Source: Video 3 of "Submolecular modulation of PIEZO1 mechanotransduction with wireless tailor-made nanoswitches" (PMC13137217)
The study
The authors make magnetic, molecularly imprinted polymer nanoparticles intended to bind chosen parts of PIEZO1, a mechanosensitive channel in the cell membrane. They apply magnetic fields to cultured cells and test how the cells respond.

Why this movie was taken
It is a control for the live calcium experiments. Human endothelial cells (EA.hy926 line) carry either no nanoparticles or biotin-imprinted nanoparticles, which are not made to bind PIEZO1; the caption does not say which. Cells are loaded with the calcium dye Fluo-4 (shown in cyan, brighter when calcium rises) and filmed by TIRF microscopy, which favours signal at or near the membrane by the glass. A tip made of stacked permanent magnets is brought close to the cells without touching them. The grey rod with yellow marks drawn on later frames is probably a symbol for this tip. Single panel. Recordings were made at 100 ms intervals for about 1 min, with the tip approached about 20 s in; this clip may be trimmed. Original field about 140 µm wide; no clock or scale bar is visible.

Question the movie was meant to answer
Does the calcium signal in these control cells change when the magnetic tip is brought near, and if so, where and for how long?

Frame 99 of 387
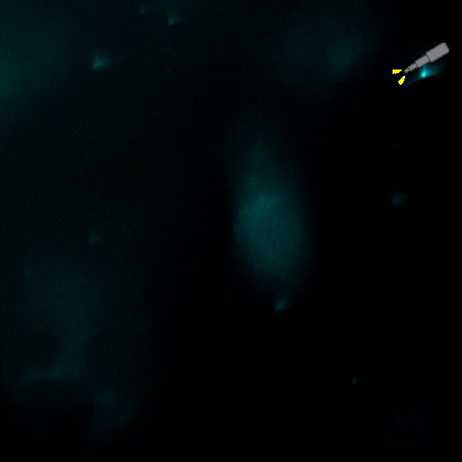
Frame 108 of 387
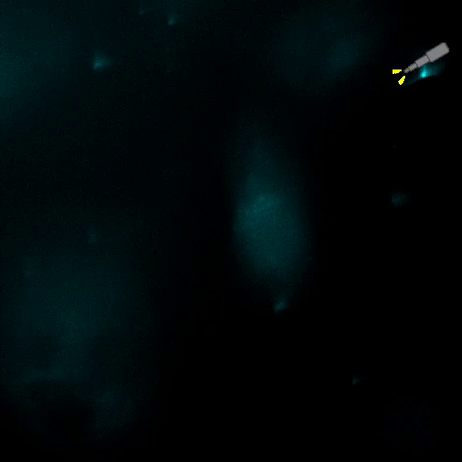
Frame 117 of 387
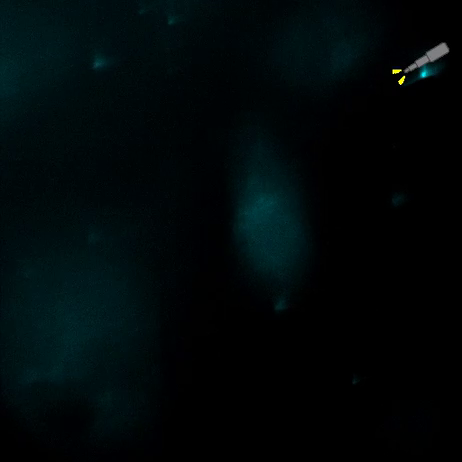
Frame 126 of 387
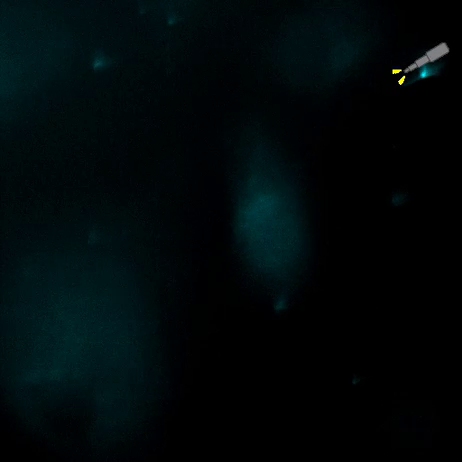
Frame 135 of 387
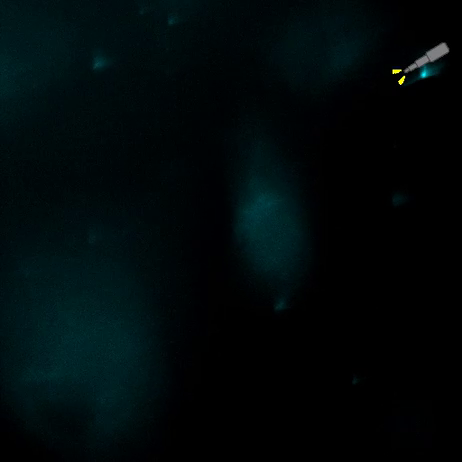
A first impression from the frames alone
Two calcium waves start in the same part of one control cell and take the same path, about 71 images apart. Seen: both rounds brighten the upper part first, then the middle, then the half facing the elongated cell, and last the lower end and dark patch (frames 99-144 and 309-363). The magnet symbol does not change before the second wave. Known: regenerative ER release can start repeatedly at a preferred site, while entry through channels all over the membrane should lift the cell more evenly. Inference: this control cell has a fixed initiation site, possibly IP3-receptor clusters, local IP3 production or input from the neighbour. The repeat shows that a local, directional calcium rise in this preparation need not mean magnetic gating.

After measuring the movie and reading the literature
Control cell's calcium waves repeat the same route
In one control recording, one human endothelial cell fires two calcium waves that start in the same region and sweep the same way 72 images apart, and its calcium was already falling from an earlier rise before the magnet was marked as near.

What cannot be tested comes first. There is no magnet-free recording, no second control movie and no blocker, so the cause and carrier of these waves are untested. The count is one cell and two filmed onsets.

Within that limit the reader's observation holds. The file is about 129 distinct images, each shown three times. In the broad lower-left cell, the maps of when each pixel reaches half its rise agree between the two rounds (rank correlation 0.93-0.95), with a median delay of 71.9 images. The agreement survives drift correction (0.93), removal of brightness and amplitude (0.82) and removal of a straight gradient (0.69). The start regions lie about 4 µm apart. The front advances at a near-steady 7-8 pixels per image without weakening, which suits a self-propagating wave.

This cell was also active earlier. It fades by 43% before the tip symbol at image 20, and that fading matches its fading after round 1 at an offset of 65-67 images. Two of four visible cells, the elongated and upper-left, were already rising before the symbol. I therefore think it more likely than not that the tip did not start the activity.

Several measurements go against a wider claim. None of 11 cells in Videos 1 and 2 cycled before the tip; small rises in two fall on an optical flash. The elongated cell's earlier spacing is about 52 images, not 66, so there is no single regular rhythm. In Video 2, one of two cells repeated its direction and one did not. An optical dip overlaps the start of round 2, although the start site had begun to rise. Tip arrival in this movie is known only from the drawn symbol.

The reader's mechanism is partly supported: a preferred start region is seen for two waves, but receptor clusters, local IP3 and neighbour input remain open. The upper-left cell leads by 9 and 12 images, yet the border facing it rises after the inner start site in both rounds.

The paper reports a weak transient control response and suggests magnetic sensitivity or indirect probe effects. The text passages, Fig. 4 and supplement passages I read mention no wave path or cycling before the tip. Because baseline is set at stimulation, cells already rising can pass the threshold: the elongated cell reaches 0.205 against 0.20. That is a caution for this movie only. Repeated release sites and spontaneous endothelial waves are known (PMC10706333), so this is a new case of a known kind.

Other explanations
1. Tip, field or handling started round 1 (~0.2). For: start-site minimum at image 24, symbol at 20; cells in Videos 1-2 are quiet until the tip. Against: the earlier decay in this cell and 2 of 4 cells rising before the symbol. In Videos 1-2 the optical flash falls within ~3 images of the symbol; this movie has no such flash, so tip arrival is not independently timed.
2. Neighbour drives the cell (~0.3 as a contributor). For: upper-left half-rise precedes the start-site half-rise by 9 and 12 images. Against: the border facing it rises 2 images after the inner start site in both rounds (35 vs 33, 106 vs 104). The elongated cell shares the neighbour's timing, so a common signal fits as well. Two cycles cannot decide.
3. Illumination, focus or drift (~0.03). Against: cells differ in phase, one only fades, path survives drift correction. It does disturb the start of round 2.
4. Uneven dye, thickness or nuclear delay imitating a path (~0.1). For: timing correlates with relative amplitude (0.64, 0.68). Against: the path still agrees at 0.82 after removing brightness and amplitude.
5. Spontaneous PIEZO1 entry as trigger: untested.

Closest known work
Nearest opened: PMC10706333 (review, passages read). Same: fixed IP3-receptor clusters, puffs preceding a regenerative endothelial wave, spontaneous waves, pulsars recurring at fixed sites. Differs: pulsars are local and in native vessels; quoted wave speeds are agonist-evoked. What is left as new: only that one EA.hy926 control cell in this dataset repeats a start region and path, with an earlier rise before the tip.
PMC5702060 (opened, passages): IP3-evoked puffs at immobile sites, then waves; stimulated HEK293/HeLa.
PMC10750190 (opened, passages): spontaneous oscillations coordinated between kidney epithelial cells, ~1 min each, bursts in 10.1% of control cells over 20 min; no within-cell path.
PMC6409003 (opened; passages only, plus abstract): IP3 oscillations after wounding in corneal endothelium.
PMC6685976, PMC3531288 (not opened, abstracts): local PIEZO1 flickers without applied force; mechanically started waves between endothelial cells.
A memory lead on caveolin-rich start sites was searched twice without success and is not used.

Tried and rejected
- Cycling before the tip as a general feature: came out against, 0 of 11 cells in Videos 1-2.
- One shared, regular rhythm: not supported; elongated cell 52 then 66, upper-left earlier cycle unreadable.
- Fixed path as a general feature: 1 of 2 Video 2 cells.
- Elongated cell path: upper part first in both rounds, but rho 0.26-0.75 by threshold, too variable to claim.
- Illumination, focus and drift: rejected for the waves; dip at images 101-103 noted.
- Exact seconds: unsettled; 100 ms, 1 min and tip at ~20 s cannot all fit 129 images with the symbol at 20.
- First rise maps in Videos 1-2 spoiled by the tip flash; Video 2 redone.
- Magnet reset of the cycle: too few cycles to judge.

